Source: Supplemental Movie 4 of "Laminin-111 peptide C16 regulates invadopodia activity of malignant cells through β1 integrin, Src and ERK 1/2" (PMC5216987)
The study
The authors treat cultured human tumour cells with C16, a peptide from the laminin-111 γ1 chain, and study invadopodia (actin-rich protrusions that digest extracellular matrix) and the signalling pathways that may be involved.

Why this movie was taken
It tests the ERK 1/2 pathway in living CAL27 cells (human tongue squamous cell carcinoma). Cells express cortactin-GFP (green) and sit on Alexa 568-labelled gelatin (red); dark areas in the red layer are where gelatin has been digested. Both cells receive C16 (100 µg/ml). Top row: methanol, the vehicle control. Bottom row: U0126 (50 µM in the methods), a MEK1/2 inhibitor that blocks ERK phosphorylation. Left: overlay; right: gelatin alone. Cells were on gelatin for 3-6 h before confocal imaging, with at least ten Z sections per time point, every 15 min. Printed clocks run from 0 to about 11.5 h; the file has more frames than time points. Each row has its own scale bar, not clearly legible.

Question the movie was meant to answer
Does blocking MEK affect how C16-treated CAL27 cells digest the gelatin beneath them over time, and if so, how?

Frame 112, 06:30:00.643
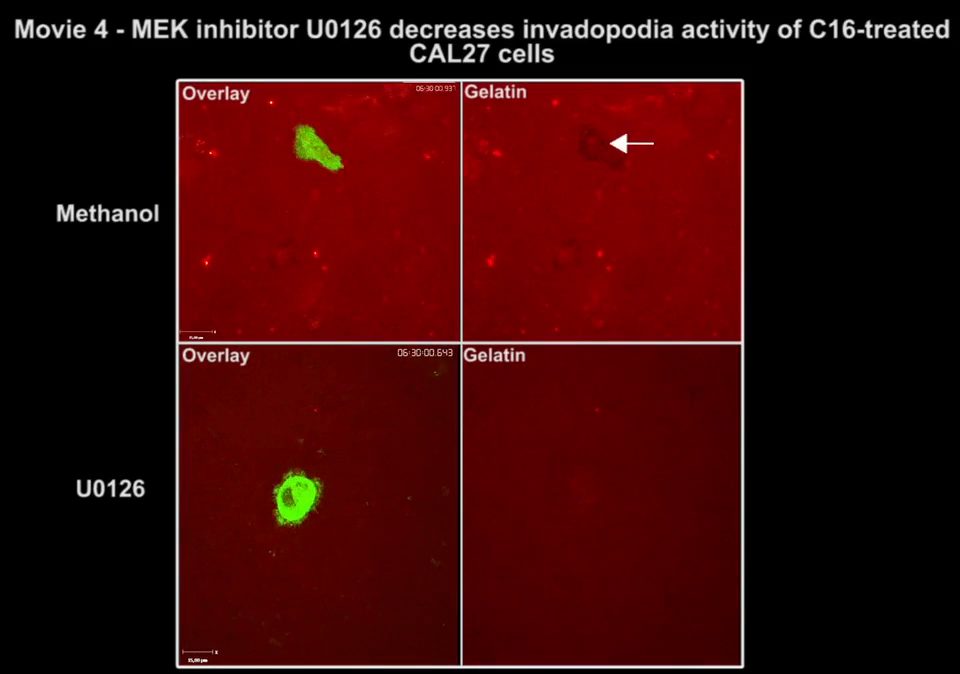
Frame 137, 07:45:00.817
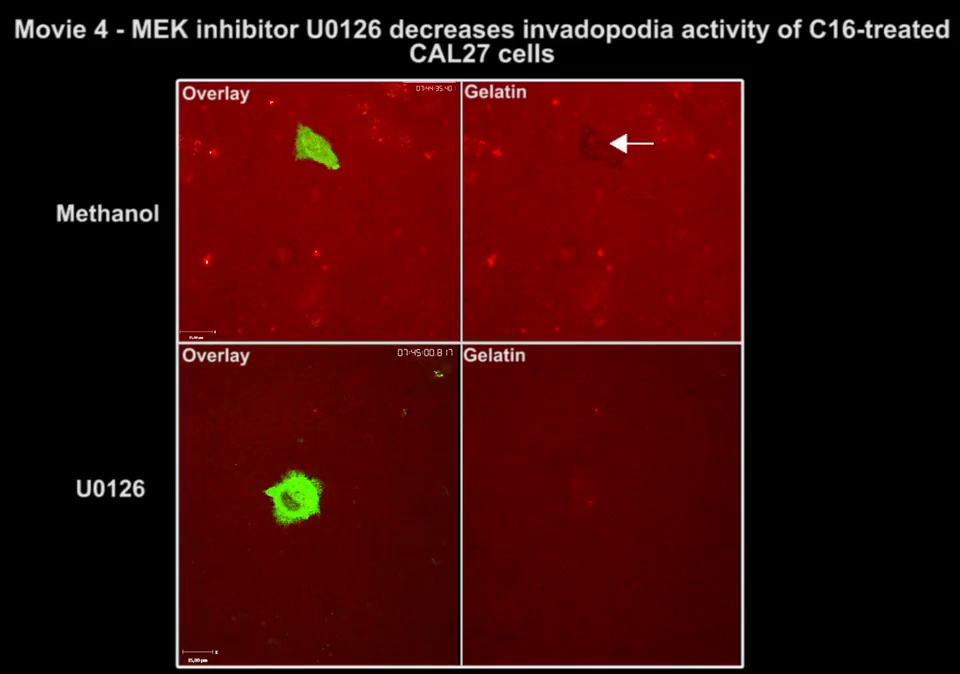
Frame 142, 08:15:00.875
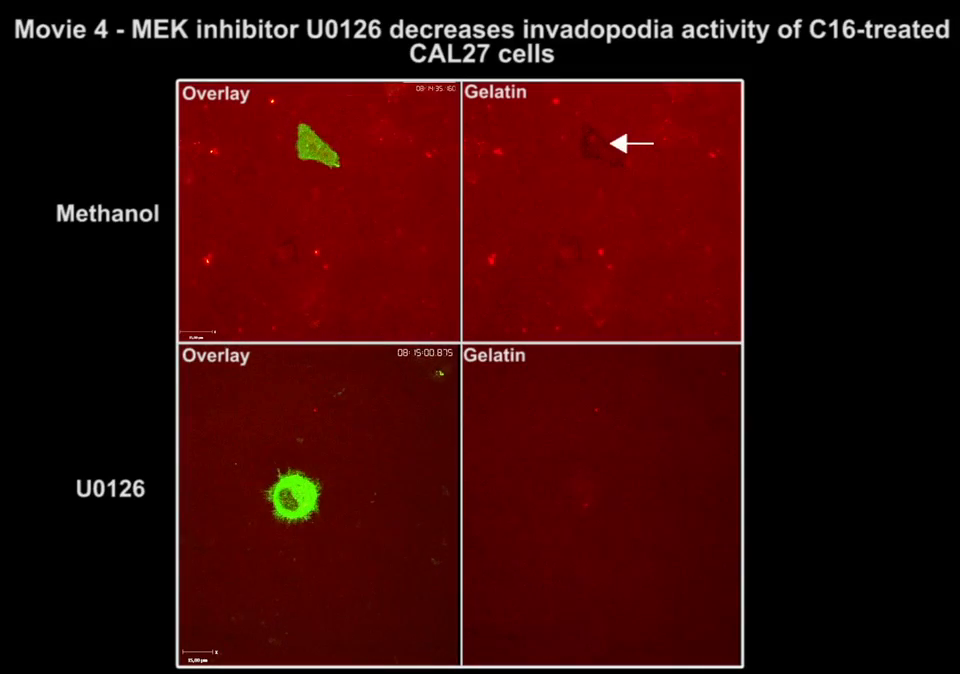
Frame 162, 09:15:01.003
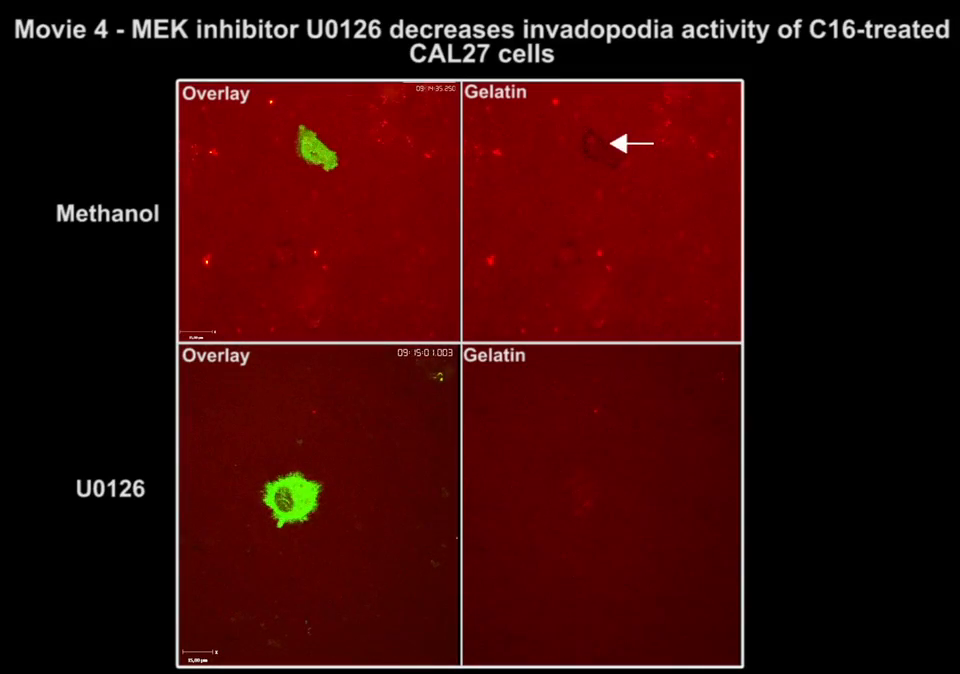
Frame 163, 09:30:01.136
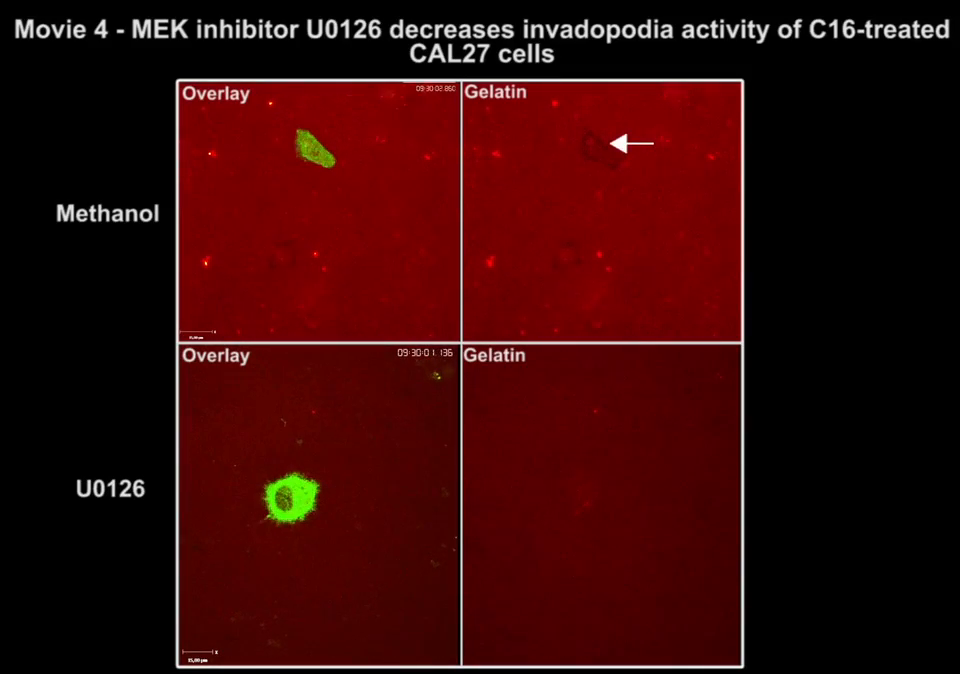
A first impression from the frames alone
Dark gelatin under the vehicle cell follows the cell and recovers after it withdraws. Frames and notes: the dark area enlarges to about 05:30, then shrinks with the cell's footprint, and the vacated ground becomes bright again. Established: proteolytic loss of bound fluorescent gelatin should leave a lasting dark mark. Inference: at least the recovered part is reversible pressing, lateral displacement by traction, shading or a focus effect. This is unexpected for the condition meant to show C16-driven digestion, and it affects how the drug comparison should be read. The patch still covered at the end could still contain real digestion.

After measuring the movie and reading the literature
"Digested" gelatin brightens again when cell leaves
Under the one control cell in a movie captioned as showing increasing gelatin digestion, all 125 measured dark pixels that the cell later left for good became bright again, so on that edge ground the darkness was not lasting digestion, although its cause is untested.

The cause of the effect described here could not be tested: that needs raw Z stacks, embedded beads or a protease inhibitor. The count is also small: one vehicle cell, with full recovery in 1 of 9 measured arms across five movies.

Fluorescent gelatin assays rest on a simple idea: digestion should leave a mark after the cell moves away. The upper cell in Movie 4 fails that test on the ground it vacates. This CAL27 cell, given C16 and vehicle, spreads by about 2 h and then slowly shrinks, and the dark patch follows its outline. All 125 dark pixels left for good recovered, from 0.864 of surrounding brightness to 1.003 (95% CI 0.991-1.014). Edge ground still covered at the end stayed at 0.864, and masks shifted onto bare gelatin gave about 1.0. Brightness returns over one to three 15-min intervals, and the continuously covered core does not deepen over 11.5 h. Departures are staggered, which argues against global focus drift.

The same test finds lasting loss elsewhere. In Movie 1 (C16, CAL27) dark spots stay dark when uncovered (0.859, then 0.835). In Movie 5 (methanol + C16, HT1080) vacated dark ground remains at 0.878, a partial recovery from 0.802. Movie 3 shows a large reversible step: a visiting cell's footprint jumps from 0.40 to 0.70 in one frame as it leaves.

Several results limit the claim. Vacated ground is a thin edge covered for a median of about 2 h, whereas the paper puts CAL27 digestion after 6 h, so digestion under the long-covered centre or the printed arrow remains possible. Newly covered ground darkens at once but keeps darkening for an hour. Six of nine arms have no dark footprint at the first point measured and three are bright, including the C16 CAL27 cell of Movie 1, so a shadow under every cell is not the answer. Bead peaks are noisy.

Pressing or pulling of gelatin out of the plane, and optical shading, both remain. No bright rim appears outside the edge. Cell-wide indentation is known for monocytes on compliant gels, but thin gelatin on glass compresses little.

The paper reads dark area as digestion and captions this cell as increasing in activity; Fig. 5D shows about 6-fold by 2 h for ten cells. Here dark area about doubled and fell to 1.35-fold by my threshold. One cell cannot overturn that average or the fixed-cell data, but it illustrates the claim poorly. Published methods already compare long-covered ground at start and end with a protease-blocked control. This is a new case of a known kind.

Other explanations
1. Real proteolysis of the vacated ground: predicts lasting marks. Against: 0 of 125 dark px stay dark, while Movies 1 and 5 keep marks. About 4%. Digestion hidden under the final footprint: perhaps 30%, because vacated ground was covered only about 2 h (median).
2. Digestion refilled by fresh or soluble gelatin: would have to restore full brightness within 15-45 min here, while marks last in Movies 1 and 5. About 2%.
3. Global focus drift: recovery is local, departures span time points 3-37, and covered edge stays at 0.864. Bead peaks are noisy, so about 4%. A cell-local focus or aberration effect is part of the best explanation.
4. Compression, colour bleed or registration: separate panel 284 px away; shifted-mask null about 1.0. About 2%.
5. Regression to the mean: unselected pixels also recover, 0.923 to 1.019. Not sufficient.
6. Optical shading vs mechanical deformation: not separable here.

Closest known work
Nearest opened: PMC4103095 (passages, Berginski 2014): live Alexa 568-gelatin assay that uses ground covered at least 2.5 h, compares first and last images, and has BB94 as protease-blocked control with local correction. Same: asks for lasting, locally corrected loss. Differs: no footprint recovery in the passages I read.
PMC5216987 (opened, source): same movie, dark areas read as digestion; no reversibility analysis found.
PMC9189428 (opened, passages, Schürmann 2022): monocytes make a cell-wide indentation in compliant gels and surface beads leave the focal plane. Same: a cell-scale push could dim a plane. Differs: monocyte podosomes, bead-labelled gel, no gelatin degradation.
PMC4377574 (opened, passages): invadopodia enter a 100 nm gelatin layer, but stiff glass allows only limited compression; this speaks against pure compression.
PMC6196225 (title and abstract opening only): ERK in tongue-cancer invadopodia.
Left as new: only the measured full recovery under one CAL27 cell that the source presents as digesting.

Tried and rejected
Phase-correlation drift correction: bead positions jitter by several px, so unregistered versions were also run with the same answer. The 3-px always-covered-then-free group was dropped. The Movie 3 vacated ring (0.647 to 0.747) is not used as evidence of persistence because the dim spread lamella is under-segmented; the Movie 3 visitor ground is also partly under that dim cell, so its incomplete recovery (0.70, then 0.83) is ambiguous. Against a general effect: the Movie 1 C16 CAL27 cell, same line and peptide, has no dark footprint (1.062 at start) and leaves lasting marks. Movie 5 vacated pixels recover slightly (0.848 to 0.898 unselected; half stay below 0.9), so even that contrast is partial. The U0126 bright glow correlates with green within the cell (mostly 0.4-0.6, range 0.16-0.63), so bleed-through may contribute. Movie 1 dark-area fold change was ignored because the start is almost zero. One script ran out of memory after its main results; the rest was rerun. Searches for reversible gelatin darkening found no direct report.

